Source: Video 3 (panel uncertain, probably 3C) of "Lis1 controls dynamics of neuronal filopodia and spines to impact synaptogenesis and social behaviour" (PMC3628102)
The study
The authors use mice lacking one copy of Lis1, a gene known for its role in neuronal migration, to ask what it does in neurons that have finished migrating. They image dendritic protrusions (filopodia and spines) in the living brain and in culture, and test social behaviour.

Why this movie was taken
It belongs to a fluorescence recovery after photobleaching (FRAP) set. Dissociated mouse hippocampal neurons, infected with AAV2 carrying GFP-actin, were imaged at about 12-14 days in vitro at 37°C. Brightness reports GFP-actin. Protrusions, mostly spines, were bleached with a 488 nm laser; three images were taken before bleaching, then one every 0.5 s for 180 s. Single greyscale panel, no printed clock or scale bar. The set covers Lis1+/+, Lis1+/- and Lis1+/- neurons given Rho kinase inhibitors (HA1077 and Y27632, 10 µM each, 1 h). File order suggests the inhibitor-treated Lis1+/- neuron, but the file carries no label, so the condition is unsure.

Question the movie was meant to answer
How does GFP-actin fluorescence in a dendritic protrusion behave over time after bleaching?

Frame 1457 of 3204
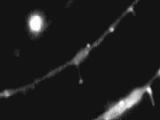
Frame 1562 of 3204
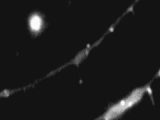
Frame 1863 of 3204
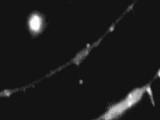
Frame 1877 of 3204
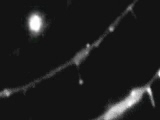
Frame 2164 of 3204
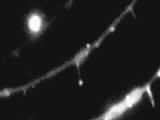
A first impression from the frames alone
The mobile actin spot sweeps around a fixed focus, as a protrusion pivoting on its foot would. The frames show one focus staying put on the far side of the process while a round spot of similar size appears first on one side of it (frames 1551 to 1562), then across the process from it (1642 to 1863), then toward the filopodium-like protrusion (1877 to 2007). By eye its distance from the fixed focus is similar from frame 1551 to 1863 despite about a quarter-turn in direction, and is greater afterwards. At frames 2098 to 2164 a dense bar joins the two sites. The notes treat the foci as separate patches or recurrent assembly. Inference: they could be foot and head of one spine or filopodium lying over the process and swivelling, with the bar as its neck. Dendritic filopodia are known to swing, but the pivot geometry is not explained in the notes. Independent actin foci or focus changes could give the same picture.

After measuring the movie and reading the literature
Actin spot slides along dendrite edge, not pivoting
In one nerve-cell branch, a bright actin spot that seemed to swing around a fixed point instead runs back and forth along one edge of the branch, so the nearly constant distance that suggested swinging comes from geometry.

The first reader proposed that a bright actin spot swings about a fixed focus like a protrusion on its foot. What cannot be settled comes first: there is one focal plane, no membrane marker, and one process in one movie. The nature of the spot is therefore untested.

Both foci are real. Seen from the fixed one, the mobile spot turns by about 80 degrees while staying 6-9 pixels away. But the path is not an arc. The spot keeps a nearly constant position across the dendrite (3.2 px from the axis, SD 0.23) while moving over 10 px along it. From frame 1500 to 1870 a circle about the focus leaves 0.59 px and a line 0.11 px. The line fits better in 5 of 5 separate legs of movement, with strict or loose removal of repeated images. Synthetic arcs and lines in the same process were told apart, although the tracker flattens arcs by up to about 0.6 px; the observed mid-sweep position, from a single image, lies below even the flattened arc. The distance looked constant because the focus lies opposite the middle of a straight run.

The spot stays on this margin for the whole file, reverses direction nine times, follows the outline and is almost always alone there (5 exceptions in 389 images). Against this reading, signal bridging the two foci at 1606-1870 is above what two blurred spots give (20 against 9; a synthetic neck gave 44), so a real link in that interval is possible. No link is measurable at 1330-1580, and the 'bar' at 2098-2164 is clipped during a global brightening. An apparent bulge of the outline is explained by blur. A tilted protrusion with its foot elsewhere remains possible. Some fast steps coincide with field-wide changes, so speeds there are unsafe.

In sd9 a broader accumulation also moves along one margin by eye, but the line test failed there. sd7 shows travelling actin and a new protrusion, not this behaviour. No comparison between genotypes is possible.

The paper plots only recovery in bleached protrusions. Fig 3B matches this field and is labelled Lis1+/- without inhibitor, so the file-order guess is probably wrong; the bright process is almost cropped out. Fig 2 and Sup. Fig 2 show other experiments. Mobile actin bodies are known in fly dendrites, still patches in hippocampal ones, sweeping filopodia in many cells. What is left is one modest example of edge-bound actin movement.

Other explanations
(1) Protrusion pivoting about the fixed focus (first reader): about 10%. For: quarter-turn; similar separation; bridging at 1606-1870 (contrast 20.3, mirror 4.8). Against: line beats circle in 5 of 5 legs; separation more than doubles; no neck at 1330-1580; bridging later is no better than or only slightly above the mirror line.
(2) Protrusion with its foot elsewhere or tilted in z, head projecting on the margin: about 15%. For: fast steps; cannot be excluded in one plane. Against: constant gap to a changing outline.
(3) Independent foci appearing in turn: about 5%. Against: one spot at a time, similar amplitude across steps, intermediate image at 1591 (a single image).
(4) Focus, drift, splice: not the path (upper-dendrite drift <=0.5 px over frames 949-2173), but steps at 151, 1861 and 2185 coincide with field-wide changes (88-99th percentile across regions), so speeds there are unsafe.

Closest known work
Nearest: PMC6168249 (opened): fly dendrite 'actin blobs' move both ways at about 1.4 um/min, stall and precede branches. Same: mobile actin bodies in dendrites. Left as new: a compact one, on one margin, reversing 9 times, about 5 um/min in the slow sweep (inferred), in one mouse hippocampal process. PMC6669925 (opened): hippocampal dendrite actin patches do not move over 60 min; fits the fixed focus, contrasts with the mobile one. PMC8960877 (opened): filopodia sweep and rotate about their base; the pivot analogue, whose arc we do not find. PMC5372798 (not opened, abstract): actin waves in hippocampal neurites.

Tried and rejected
Nearest-neighbour linker lost the spot after 1600; replaced by a Viterbi track and sub-pixel maxima. Strict duplicate rule (264 images) missed frame 1591; loose rule (389) slightly exceeds the expected ~363 because compression makes repeats look distinct; both agree. Focus track after 2600 hops to another patch and is not used. sd9 line test failed. Outline bulge as evidence: withdrawn.

